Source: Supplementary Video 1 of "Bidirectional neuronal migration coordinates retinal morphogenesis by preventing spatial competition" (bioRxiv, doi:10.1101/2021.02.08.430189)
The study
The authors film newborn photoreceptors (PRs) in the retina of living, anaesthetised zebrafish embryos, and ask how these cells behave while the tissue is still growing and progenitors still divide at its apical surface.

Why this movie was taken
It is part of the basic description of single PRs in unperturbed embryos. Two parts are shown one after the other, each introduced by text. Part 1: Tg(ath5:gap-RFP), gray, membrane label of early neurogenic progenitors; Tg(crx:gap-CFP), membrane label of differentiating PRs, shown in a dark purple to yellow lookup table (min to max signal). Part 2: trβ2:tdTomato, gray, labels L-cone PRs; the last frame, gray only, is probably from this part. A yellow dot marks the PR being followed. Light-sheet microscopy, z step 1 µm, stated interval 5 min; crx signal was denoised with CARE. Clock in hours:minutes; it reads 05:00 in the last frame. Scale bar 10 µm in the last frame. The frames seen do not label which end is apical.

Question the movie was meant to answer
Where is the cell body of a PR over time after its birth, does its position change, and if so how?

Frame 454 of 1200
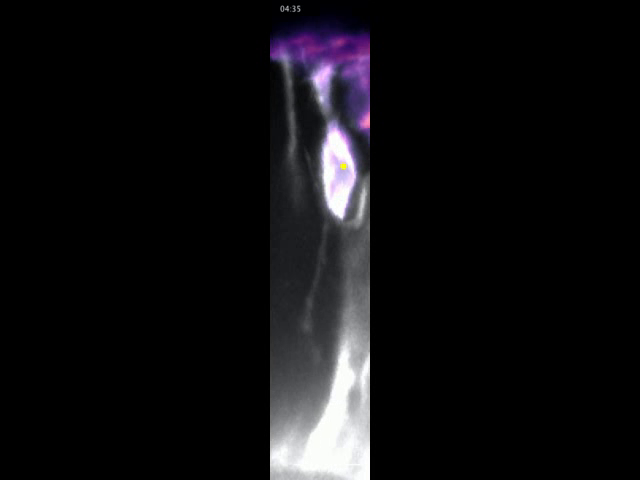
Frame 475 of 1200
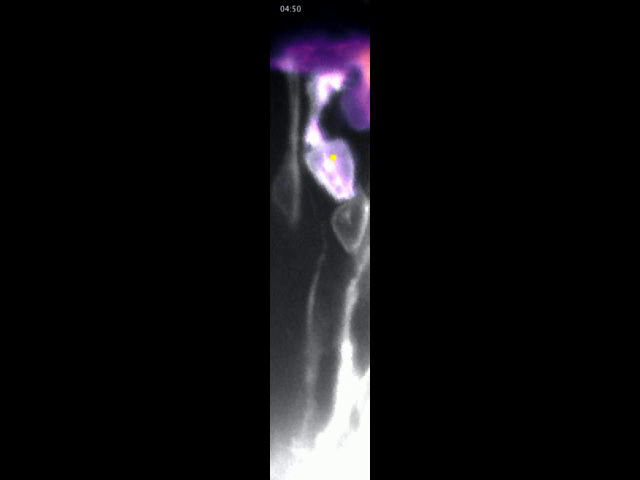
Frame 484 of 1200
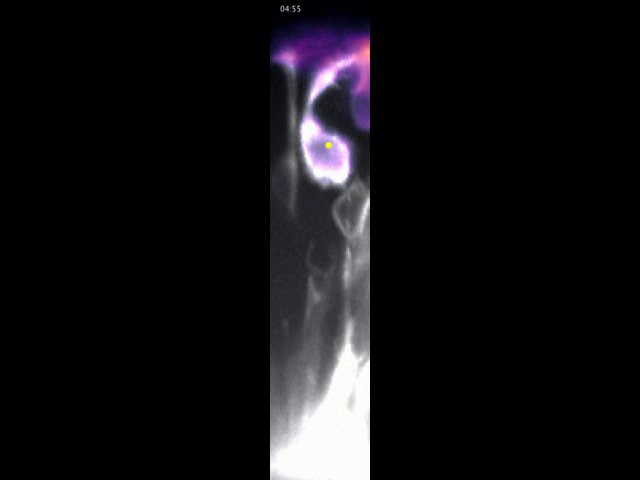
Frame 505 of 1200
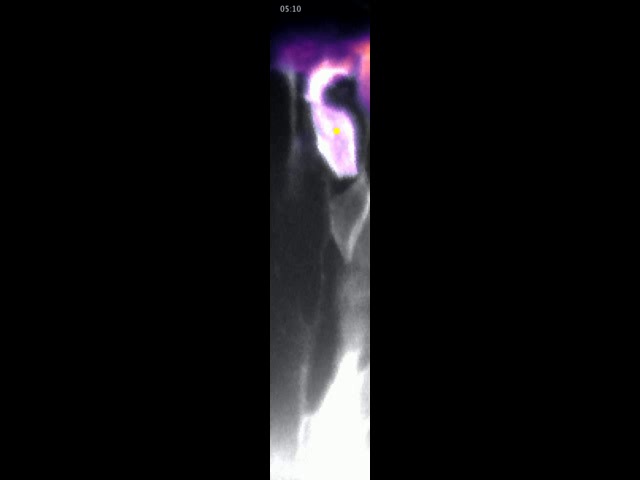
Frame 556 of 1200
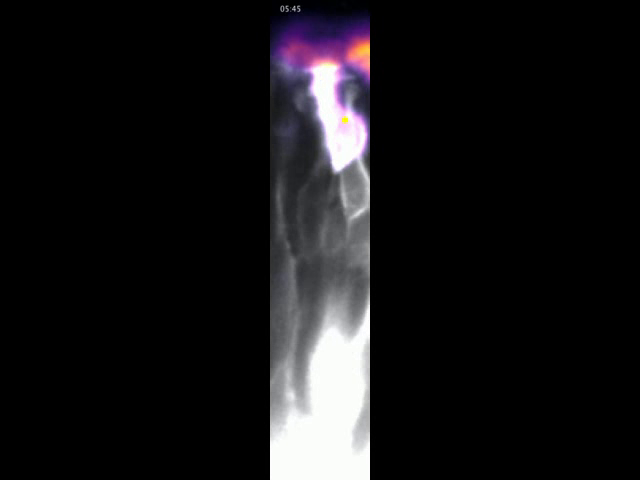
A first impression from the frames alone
The stalled PR bends its apical process around an unlabelled rounded space, possibly a mitotic progenitor holding the apical surface. Seen: from about 04:40 the PR's process curves around a smooth dark profile next to the surface, bounded on the far side by crx-positive cells. It is clearest at 04:50 to 05:10 and roughly 6 to 7 µm across. The soma stays just beneath it. By 05:25 to 05:45 the profile has shrunk or gone and the process is a straight, broad column. The notes speak only of crowded neighbours. Established: retinal progenitors round up at the apical surface to divide. Inference: a rounded, reporter-negative mitotic cell may be holding the place the PR needs, so the PR waits and deforms until it is vacated. That would show competition for apical space at the level of single cells. The profile may persist longer than one mitosis, and an unlabelled interphase cell or a PR is also possible.

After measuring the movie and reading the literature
Migrating photoreceptor bends round dark gap without stalling
In the one cell that can be followed, a young zebrafish photoreceptor bends round an unlabelled dark gap near the retinal surface, but it keeps climbing while the gap is large and pauses only after the gap has almost closed, so the movie does not support the idea that a dividing neighbour there was blocking it.

The decisive test cannot be run: nothing in these movies labels all membranes or chromatin, so what fills the gap is unknown. The test that could be run, timing, came out against the reader's interpretation in the one cell available.

Newborn photoreceptors in the zebrafish retina sink from the apical surface and later climb back. The reader proposed that this cell, nearly home, was held up by a progenitor dividing in its place.

The gap and the bend are seen. At about 04:45-05:10 the apical process arches round a dark area 6-7 um across. The authors print this cell at 04:55 in Fig. 1A, and their summary drawing gives the late photoreceptor a curved process.

Two parts of the description fail. The gap is not a closed round body that arrives at 04:40: dark space is there from at least 04:05, usually open or cut by the crop, without a visible membrane. And the cell does not stall beside it. From 04:35 to 05:15 the soma climbs from 14.7 to 7.1 um below the surface (-12.1 +/- 0.5 um/h); from 05:15 to 05:55 it is flat (+1.1 +/- 1.5 um/h). The dark area was larger in the climb than in the plateau in 8 of 8 threshold and region settings. If a cell in this gap had been the obstacle, the order should be the reverse.

Some measurements favour the reader. The climb beside the gap is slower than the earlier ascent. The dark area peaks briefly at 04:50 in 8 of 8 settings, about the length of a mitosis (7-12 min from prometaphase to anaphase in hindbrain), and control mitotic cells do lie between photoreceptor processes. A sideways shift of the soma would give the same peak. A lateral jump at 04:30 and growing saturation limit the area measure.

A bend beside a dark space is seen in 1 of 4 other movies (S6), where the photoreceptor later retreats about 3.9 um; nothing identifies the space. Part 2 shows a bend without a labelled neighbour. A near-surface plateau is plotted for another photoreceptor in Fig. 4D, so pausing there is already on record; its cause is untested here.

The nearest work is the source paper, which argues for competition between photoreceptors and dividing progenitors but tests photoreceptors as the obstacle. Displacement by neighbours is proposed for mouse rods. What is left as new is the order of events in one cell. This is an ordinary bend in crowded tissue, with an untested possibility of brief indentation by a mitosis.

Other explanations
1. A mitotic progenitor briefly indented the process without stopping the PR: about 18%. For: peak of dark area lasting about 10-15 min, 23-41-24 um2, in 8 of 8 settings; control pH3+ cells lie among PR processes at the surface (Fig. 5E,H); prometa- to anaphase takes 7-12 min in zebrafish hindbrain. Against: no chromatin, membrane, cleavage or daughter pair seen; the dark space existed earlier; a sideways soma shift could give the same peak.
2. A mitotic cell in this gap blocked the PR and its exit released it (the reader's reading): about 4%. Against: climb of about 10-12 um/h beside the gap, plateau after it, renewed rise about 40 min after near-closure. For: the climb was slower than earlier in the ascent. A blocker outside the plane, acting in the plateau, is not excluded.
3. Plane or display change alone: about 3%. Jumps at 04:30 and 05:20 and saturation are real, but the arch spans several consecutive time points between them.
Separate question, the plateau itself: intrinsic saltatory movement is plausible. Fig. 4D plots another PR that plateaus about 7-8 um below the surface for about 50 min before the final rise (read by eye). Cause untested.

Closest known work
Nearest: the source preprint 10.1101/2021.02.08.430189 (opened). Same: this cell, the curved process (Fig. 1A, Ext. Data Fig. 6), near-surface plateau (Fig. 4D), competition for apical space. Differs: tests PRs blocking progenitors, not the reverse. Left as new: only the order of events in one cell (climb beside the gap, pause afterwards).
PMC8356022 (opened): mouse rod nuclei drift basally, probably pushed by neighbours; no bend round a mitotic cell.
PMC7538155 (opened): zebrafish apical crowding; no correlation of a nucleus's speed with neighbours' speed; progenitors only.
PMC2791877 (opened): nudging by neighbours suggested for progenitors.
PMC2727499 (opened): mitosis timing in hindbrain, yardstick only.
Searches returned no paper on a returning PR waiting for a mitosis; the journal version of the preprint was not retrieved.

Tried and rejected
Hollow's own membrane: none seen with gamma and contour displays. First dot tracking picked the bright RPE-side signal at 05:40, 05:45, 06:10 and 06:15; redone with a restricted window. First area measure included dark area left of the process to 04:15; redone at 4 thresholds and 2 regions. Telophase pair size at f41 truncated by threshold, not used. Video S6 (5 um bar): dark concavity left of the process at 04:35-04:40, then a basal retreat of about 3.9 um by 04:55; concavity reaches the crop edge and is unlabelled, so undecided - it could fit displacement by a neighbour. S1 Part 2: tilt of the process with no labelled neighbour near, so a bend is not diagnostic. An earlier draft named the stathmin movie S5; the file opened is S4.

